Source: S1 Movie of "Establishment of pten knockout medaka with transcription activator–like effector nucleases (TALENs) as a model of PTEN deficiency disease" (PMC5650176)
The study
The authors use TALENs to mutate the two medaka (Oryzias latipes) pten genes, ptena and ptenb, compare embryos lacking both with wild-type embryos, and test what inhibitors of the PI3K-AKT pathway do to development, including that of blood vessels and blood flow.

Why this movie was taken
It is the wild-type, no-drug reference for companion movies of double-knockout embryos with or without drug. A single live embryo is seen inside its egg envelope, in one panel. The paper names a Keyence BZ-9000 microscope for moving images. The picture looks like ordinary transmitted-light colour; no fluorescent marker or dye is mentioned, and the paper does not explain the bright green and purple patches, which may be a camera colour artefact on moving parts. The age of the embryo, frame interval, playback speed and scale are not stated, and no clock or scale bar is visible in the first and last frames.

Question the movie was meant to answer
In an untreated wild-type embryo, what movement, if any, can be seen in the heart, blood and body, and where?

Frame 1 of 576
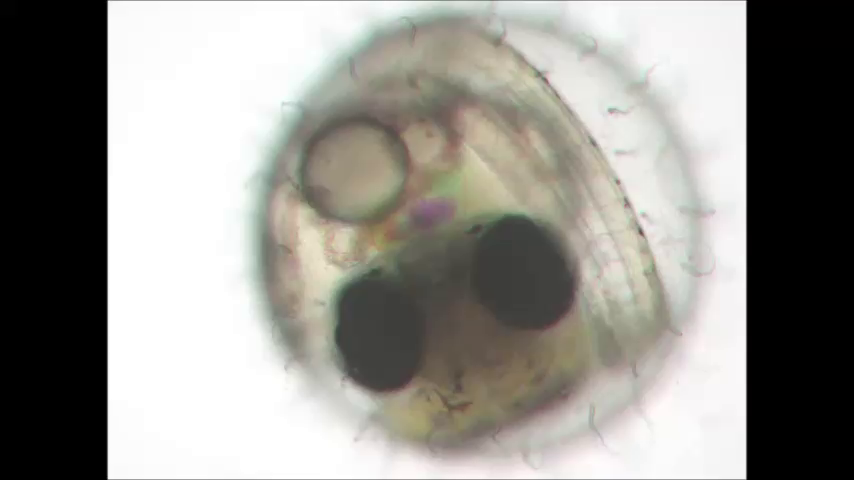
A late wild-type medaka embryo lies curled inside its chorion, living on yolk while its own circulation distributes nutrients and oxygen. Both eyes are densely pigmented, and the long segmented trunk and tail arch around the yolk to near eye level, so organogenesis is well advanced, probably several days after fertilization. The large sphere is the yolk's oil droplet, a lipid reserve.

In medaka, the heart sits under the head against the yolk. Venous blood crosses the yolk surface into the sinus venosus and atrium, and the ventricle then drives it toward gills, head and trunk. Here, haemoglobin-tinted tracks beside the oil droplet probably mark blood converging on the heart. Next to them, between the droplet and the head, sit mismatched colour patches; if the camera records its colour channels at different moments, they could mark beating chambers, but one frame cannot prove contraction or flow.

PTEN removes a phosphate from PIP3, restraining PI3K-AKT signalling, which influences growth and vessel formation. With both pten genes intact and no inhibitor present, this embryo sets the baseline for the double knockouts. The coming frames should test whether the heart beats, blood moves and the body muscles twitch.

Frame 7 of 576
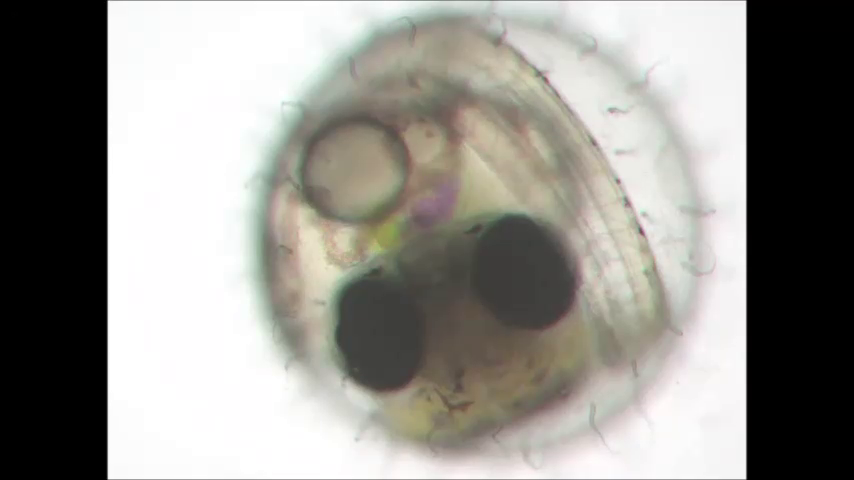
The heart is probably beating: between the oil droplet and the head, two adjoining regions change together while everything around them holds still. The region nearer the trunk lengthens from a compact oval into a band reaching away from the head, and the blood-tinted spot on its other side, near the eye, gives way to a paler patch. Such paired change fits atrium and ventricle filling and emptying out of step, with cardiomyocytes shortening as calcium rises in them. I cannot yet say which chamber is which, and the colour mismatch makes their true outlines unreliable.

The change falls between frames 3 and 6, with no visible change before it, so this is one shift in state rather than a measured cycle. That blood-tinted spot, which I took for converging vessels, now looks more like part of the heart or its inflow.

Eyes, trunk and tail stay put, so no body twitch explains the movement. Blood flow in the yolk vessels is not resolved.

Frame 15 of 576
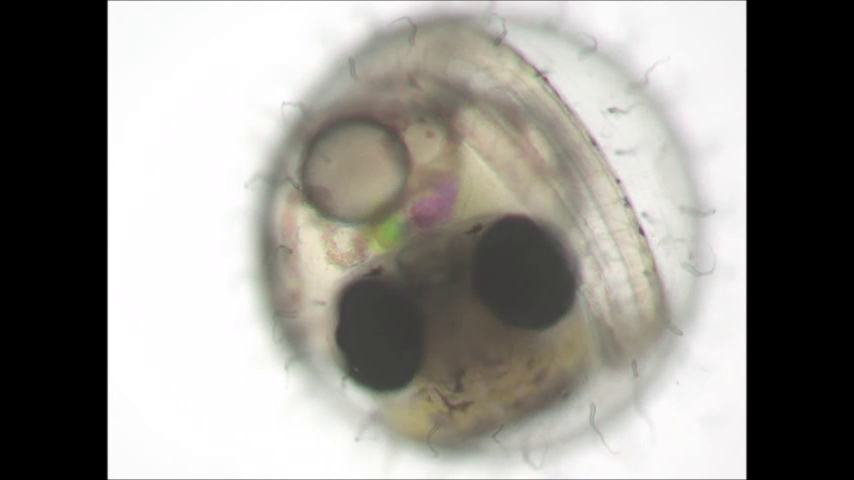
The heart region changes again, consistent with continued beating, but a full contraction and refilling still cannot be traced. Between frames 11 and 14, both presumed chambers shift together: the one nearer the trunk keeps its elongated outline while its colour mismatch reddens, and its neighbour becomes more strongly mismatched. Moving walls or a changing blood volume between colour exposures would produce this, so the hue itself does not measure blood or oxygen.

The near-identical views from frame 7 to 11 are probably repeated camera images rather than a cardiac pause, so my earlier "shift in state" may simply be two sampled phases of the beat, and no rate can be read from it.

On the yolk beside the heart, toward the nearer eye, fine reddish speckling is now clearer. It may be red cells travelling in a vein toward the inflow, though no individual cell can be followed. Eyes, somites and tail hold position, so the skeletal muscle shows no twitch.

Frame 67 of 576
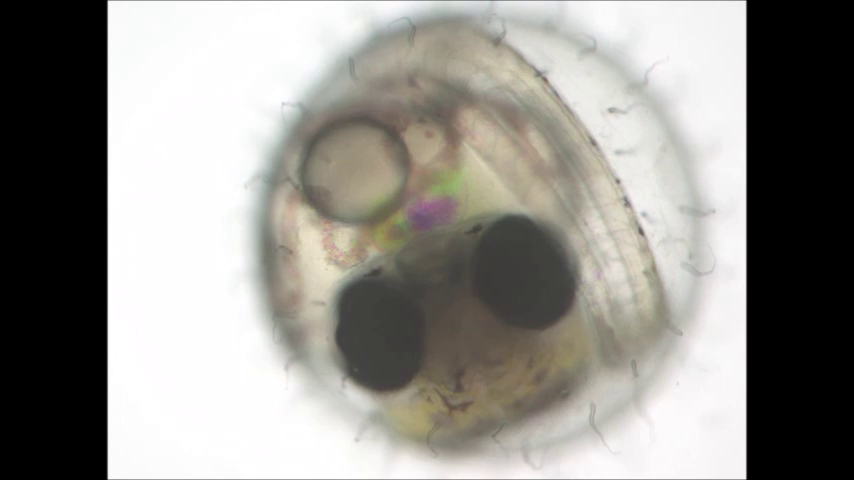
The heart has returned to a form close to the one it started with, which makes a repeating beat much more likely than a one-way shift. The presumed chamber nearer the trunk stays elongated in the views through frame 58, then by frame 67 is a compact oval drawn toward the head. The space it vacated shows the opposite colour mismatch, as expected if wall or blood occupied it during only some of the camera's colour exposures. Its neighbour regains the blood-tinted spot at the same time, so that spot does belong to the heart or its inflow.

This pairing fits atrium and ventricle emptying in turn. The neighbour lies beside the speckled yolk track, so it is probably the inflow side, though flow direction is not visible. The long similar stretch may reflect sampling of similar phases, so it gives neither a pause nor a rate.

The speckling persists in place, probably red cells in a vein, but none can be followed. Eyes, trunk and tail remain still.

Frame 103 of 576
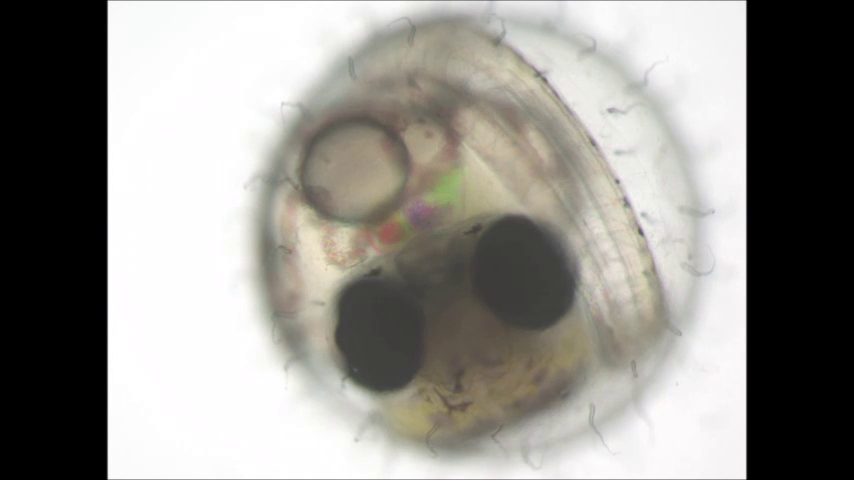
The heart's two presumed chambers trade blood within a single light exposure, which fits atrium and ventricle filling and emptying alternately. At frame 95 only the blue-light exposure changes, and in it blood spreads into the trunk-side chamber from its trunk end while the neighbour is still nearly full. At frame 103 only the green-light exposure changes, so that pair of views can be compared directly: the trunk-side chamber's blood-filled area shrinks by about a third, withdrawing toward the neighbour, while the neighbour's grows more than threefold as a round central pool. The two views probably come from different beats, so this is not one traced contraction.

A thin curved line edges the neighbour on its yolk-vein side, probably the chamber or inflow wall. However, a ventricle emptying toward its atrium would be surprising, so the chamber names stay provisional.

Blood is probably moving too: the yolk track keeps its outline while its coloured grains rearrange, as expected if red cells shift between exposures. Similar faint grains along the trunk beside the eye hint at flow there. No cell can be followed, so direction and speed remain unknown. Eyes and somites stay still.

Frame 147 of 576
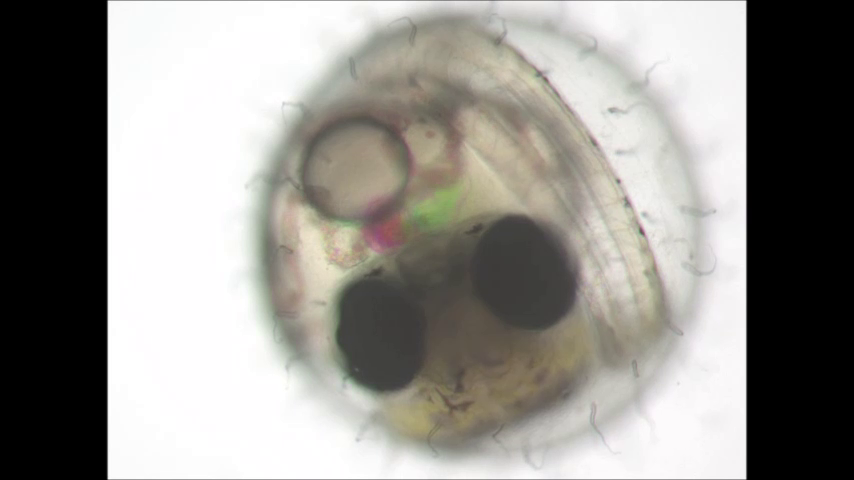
The heart's two presumed chambers reach opposite extremes, strengthening the case that atrium and ventricle fill and empty alternately. At frame 111 the blue-light exposure shows the trunk-side chamber gaining more blood while its neighbour loses some, first from the yolk-vein side. Between frames 125 and 132 the green-light exposure changes instead: the yolk-vein-side chamber's blood more than doubles in area and reaches over the oil droplet's edge, while the trunk-side chamber is left almost empty. Each exposure therefore catches a different moment of the beat, so the mixed colours record alternation, though contraction itself is not traced.

By frame 147 a little blood has reappeared at the trunk end of the emptied chamber, away from its partner. Entry there would suit a venous inflow, and so an atrium. If the sampling runs backward through the beat, the same views would show a ventricle emptying toward an outflow. I cannot yet choose between these.

The grains in the yolk track rearrange within the same outline by frame 147, as expected of passing red cells, but none can be followed. Faint colour edging appears on the eyes, oil droplet and chorion together, so the whole egg shifted slightly. A muscle twitch could rock it, but so could the stage; somites and tail show no bending.

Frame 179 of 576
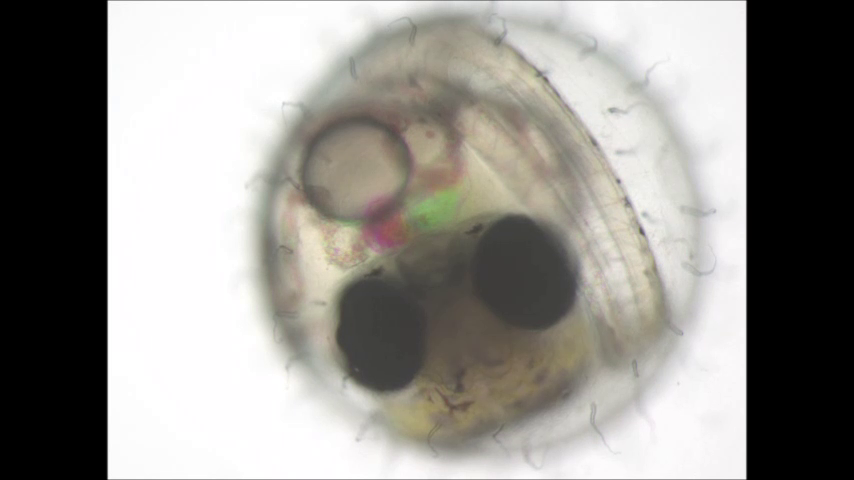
The trunk-side chamber is caught shorter in one exposure while everything else holds, which supports continued beating without adding a traceable contraction. Between frames 152 and 163 only the red-light exposure changes. In it, blood has left the trunk-side chamber's trunk end, so the chamber's tapered end becomes blunter and the neighbouring band looks more blood-tinted. The yolk-vein-side chamber barely alters. Haemoglobin absorbs red light weakly, so this exposure shows blood and tissue together with lower contrast. The view then holds to frame 179, probably repeated images rather than a pause.

The grains in the yolk track change again in the new exposure, consistent with passing red cells.

The colour edging on eyes and chorion fades because the new exposure has recorded the egg in its shifted place too; the egg has therefore not necessarily moved back. The mismatched patch on the oil droplet's heart-facing rim is probably the full chamber overlapping it. Somites and tail still show no bending.

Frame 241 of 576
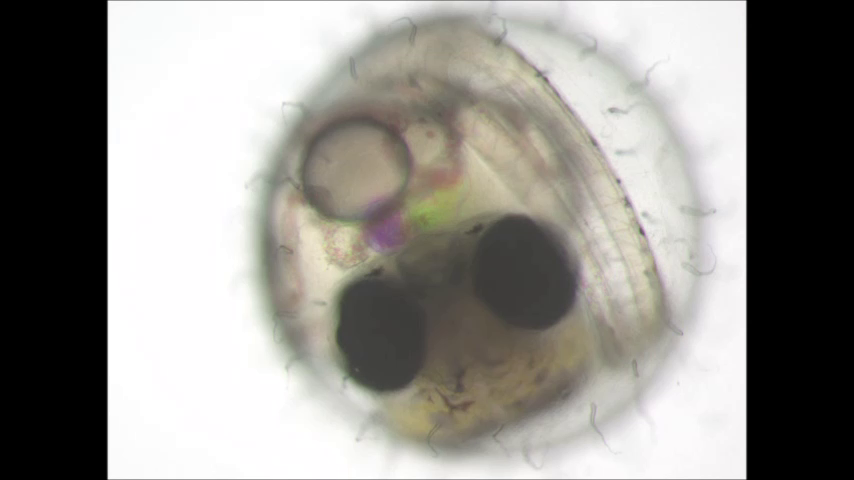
The heart's two chambers are caught in opposite states by different exposures, which is what alternating blood content would produce. At frame 204 only the blue-light exposure changes: the yolk-vein-side chamber, dark with blood before, is now nearly empty there, and the trunk-side chamber has become nearly full. The green-light exposure still shows the reverse, a full yolk-vein-side chamber beside an empty partner. At frame 236 the red-light exposure changes the other way, with the yolk-vein-side chamber darkening and the trunk-side chamber clearing, from its trunk end first. Two exposures therefore agree on one phase while the third shows its opposite. No single contraction or rate can be traced, because each exposure may come from a different beat.

The patch overlapping the oil droplet's rim changes with the yolk-vein-side chamber, so it is probably that chamber seen at the droplet's edge.

Grains in the yolk track rearrange again within a fixed outline, consistent with red cells passing. Slight colour edging on eyes and chorion suggests the whole egg is a little displaced between exposures, but somites and tail show no bending.

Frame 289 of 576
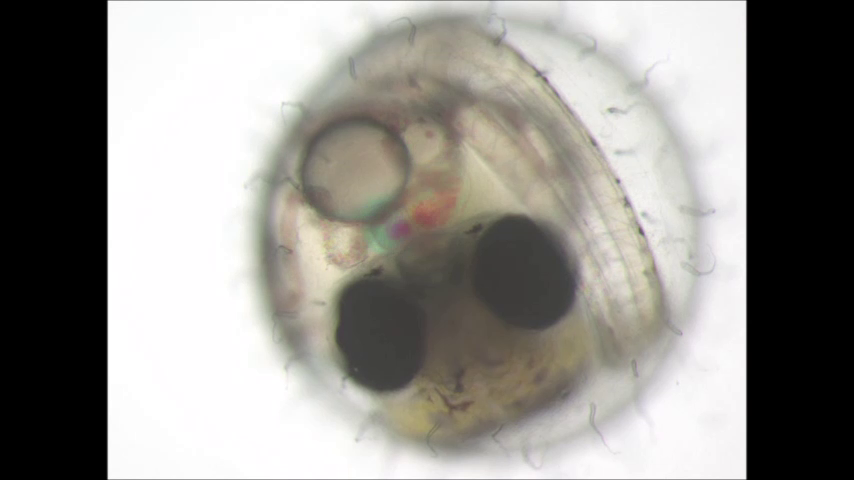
The heart now shows both extremes of its beat at once: in green and blue light the trunk-side chamber is full of blood and the yolk-vein-side chamber near empty, while the red-light exposure still shows the reverse. At frame 273 the red-light exposure catches the trunk-side chamber at its palest and its partner at its darkest. By frame 289 the green-light exposure has changed to match the blue one, so the trunk-side chamber looks broadly blood-tinted: its red cells absorb green and blue light, and it is empty in red. Its blood extends to its trunk end.

The yolk-vein-side chamber, full in the previous green exposure, is reduced there to a small dark spot drawn toward its partner, about a fifth of its former area. The space behind it is crossed by a thin curved line that is probably its wall. This fits an atrium squeezing its last blood into a filling ventricle. It would also fit a ventricle ending its contraction, with its openings facing the other chamber, so the assignment remains open and the transfer is not traced.

The patch at the droplet's rim changes with this chamber again, supporting its place in the heart. Grains in the yolk track rearrange, consistent with red cells passing. Somites and tail show no bending.

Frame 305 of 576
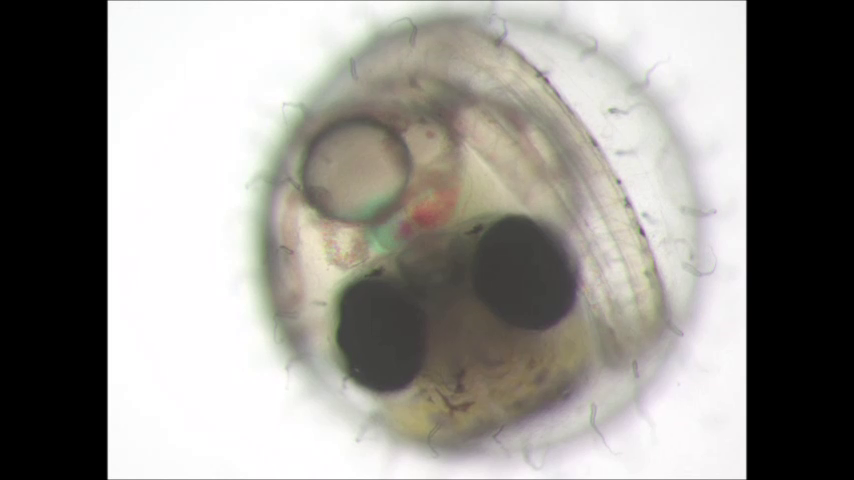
The heart is caught in small successive steps around the same phase, with the presumed atrium's blood confined ever closer to the ventricle. The inflow chamber's dark spot first changes only in its edge and tint, then by frame 305 shrinks to a small remnant against its partner, while the space behind it keeps the opposite mismatch. The trunk-side chamber stays in place and becomes more evenly blood-tinted. This fits an atrium nearly emptied through the atrioventricular canal into a filled ventricle, and the remnant probably lies at that canal.

The steps probably come from different beats sampled at slightly shifted phases. If sampling slips backward through the cycle, their order would be reversed, so they do not show the direction or speed of a single contraction.

Grains in the yolk track rearrange again within its outline, consistent with passing red cells. Colour edging on eyes and chorion at frame 305 suggests another slight whole-egg shift, without visible bending of somites or tail.

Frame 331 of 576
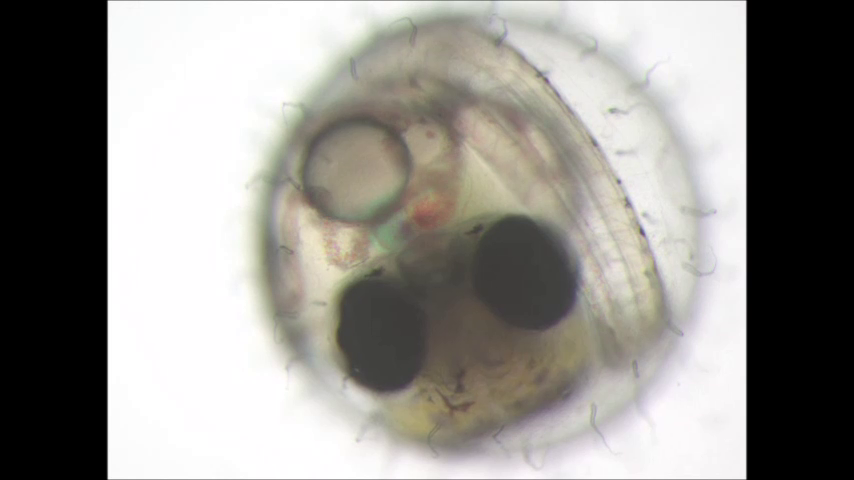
The trunk-side chamber stays full and the yolk-vein-side chamber nearly empty in green and blue light, while the red-light exposure catches a different moment of the beat. Through frame 309 little changes. At frame 330 only the red-light exposure changes, and in it blood has appeared at the trunk-side chamber's trunk end and toward the junction of the two chambers. These places therefore look duller in the combined view, and the chamber seems rounder. Its outline in green light still extends toward the trunk, so there is no sign that it has contracted.

The small spot between the chambers turns grey for the same reason: the red-light exposure is now dark there, probably from blood or wall near the atrioventricular canal. Blood at the trunk end while the rest of that chamber is still pale again suggests that blood enters or leaves by that end.

Grains in the yolk track change within its outline, again consistent with passing red cells. The colour edging on eyes and chorion weakens as the new exposure records the egg in its shifted place. Somites and tail show no visible bending.

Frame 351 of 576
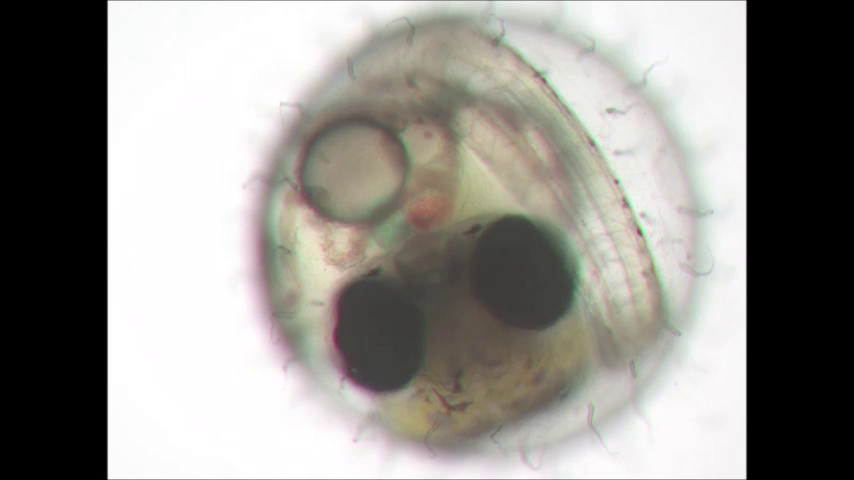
The whole egg moves this time, while the heart stays near the phase seen before. Eyes, trunk, oil droplet and chorion filaments are all displaced slightly in the same direction, and colour edging appears along the trunk, eyes and chorion, so the egg was moving while the colours were exposed. The trunk keeps its curve and its place relative to the eye and chorion. A body twitch, in which somite muscle shortens on one side, should bend the trunk within the envelope. A jolt to the dish or stage therefore fits better, though a twitch too brief to see could have rocked the egg.

In the heart, the presumed ventricle becomes more evenly blood-tinted and the dull spot at the atrium's end is lost. This fits a filled ventricle beside a nearly emptied atrium, but the shift itself adds edging, so these small tint changes carry little weight. Grains in the yolk track rearrange again, probably passing red cells.

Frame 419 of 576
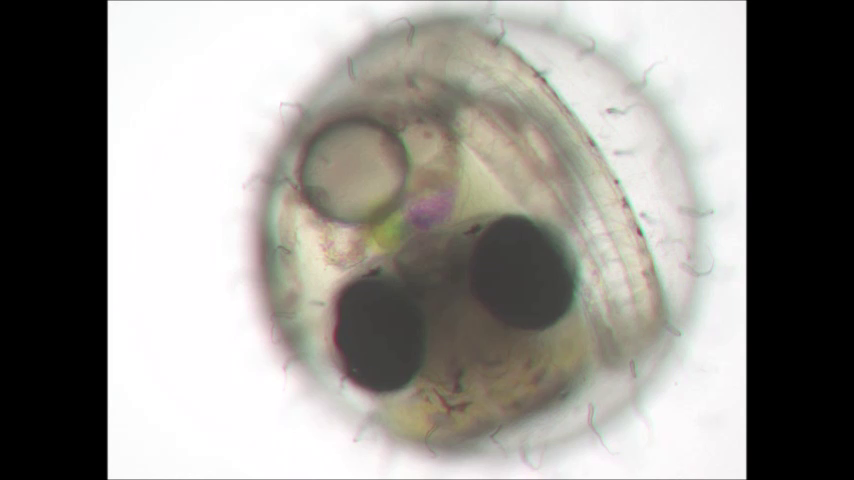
The heart is caught on both sides of a changeover, because a newer exposure shows the opposite state from the one before it. The view holds to frame 362. At frame 366 only the blue-light exposure changes: the presumed ventricle, full there until now, is nearly empty except for some blood beside its partner, and the presumed atrium, empty before, is nearly full. The green-light exposure from around frame 350 still shows a full ventricle and an empty atrium. Between the two exposures the chambers therefore exchanged states, although this may have taken part of one beat or several.

Three further blue-light changes, at frames 382, 394 and 406, clear the last blood from the presumed ventricle while its partner stays full. At frame 419 the red-light exposure shows blood again in the presumed ventricle. The last blood lies nearest the partner rather than at the trunk end, which is not what a ventricle emptying away from its atrium would show; either sampling slips backward through the beat or the chamber names should be swapped.

Grains in the yolk track change with each exposure, consistent with passing red cells. Edging on the chorion strengthens at frame 374 because the blue-light exposure does not share the jolt recorded earlier in green. Somites and tail show no bending.

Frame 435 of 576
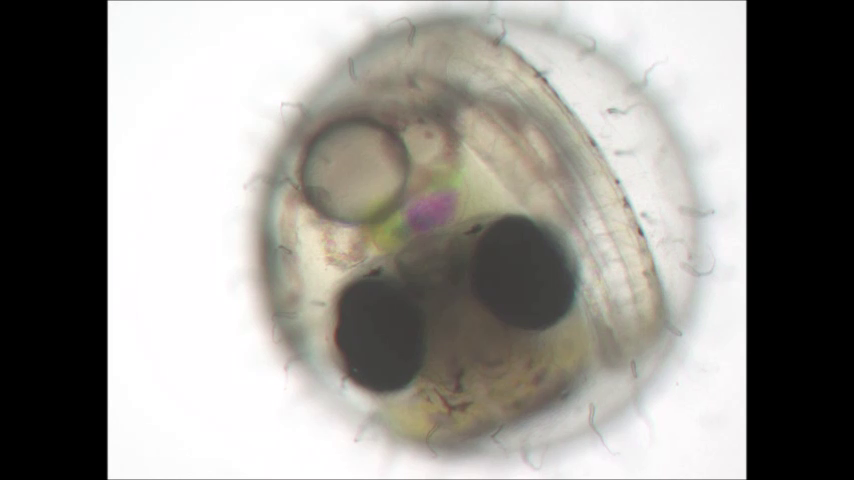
The heart returns to a state like the one at frame 67, which supports a repeating beat. Nothing changes to frame 422, then by frame 435 the presumed ventricle is a sharper oval, darker to green light. The reddish tissue bordering it toward the trunk has gained the complementary mismatch, pale to green but darker to the other exposures. The ventricle's far wall probably occupied that space in only some exposures, drawing back as its muscle shortened. An outflow vessel filling as the ventricle empties could look similar, so a wall contraction is not proven.

A dark spot has also reappeared at the presumed atrioventricular canal. Being dark to all exposures, it may be tissue as well as blood, since haemoglobin absorbs little red light.

Grains in the yolk track rearrange again, probably passing red cells. The edging on eyes and trunk weakens while the somites keep their curve, so the egg is settling without a visible body twitch.

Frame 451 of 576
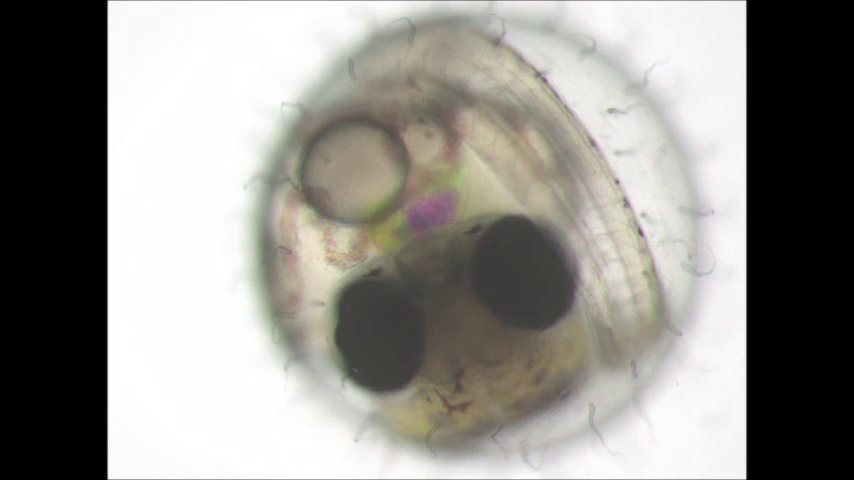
The heart is again sampled at almost the same phase, so this stretch adds consistency to the beat but no new contraction. Only the red-light exposure changes, at frame 451. The presumed ventricle keeps its oval outline and its complementary border toward the trunk, and the presumed atrium stays dark mainly to blue light and becomes slightly more uniform. The dark spot at the presumed atrioventricular canal persists through frame 451. It could be a little blood or canal wall, and this interval does not separate them.

Grains in the yolk track change within the same outline, again probably passing red cells, with no direction readable.

At frame 451 the edging on the nearer eye and adjacent chorion changes tint together, because the egg has moved slightly by the time of the new exposure, which makes the small heart tint changes less certain. Somites and tail keep their curve, so no body twitch is visible.

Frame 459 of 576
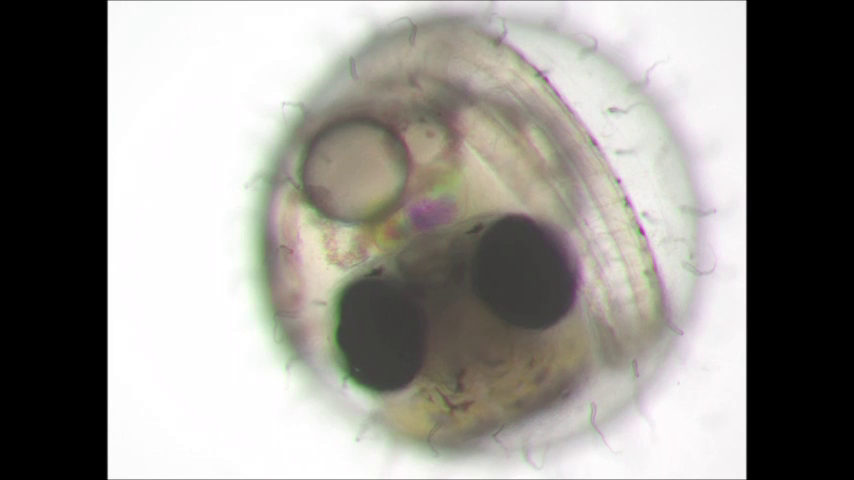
The heart is sampled at a new phase, with the presumed ventricle probably more contracted and the presumed atrium holding blood. Nothing changes to frame 452. By frame 459 the ventricle's area dark to green light is flatter, its trunk-facing upper corner drawn back toward the head, and tissue pale to green light fills the vacated space. This fits cardiomyocytes shortening and pulling that wall inward, although a ventricle not yet refilled would look similar.

In the atrium, a blood-tinted spot appears inside the region previously dark mainly to blue. Being dark to both green and blue, it probably marks red cells present through both exposures. That fits an atrium refilling as the ventricle empties, but inflow itself is not traced.

Eyes, oil droplet and trunk also shift slightly together, with opposite edging on opposite sides of the eyes and chorion, so the whole egg moved during exposure. The heart's shape change exceeds that edging. Somites keep their curve, favouring an external jolt over a body twitch. Grains in the yolk track rearrange, probably passing red cells.

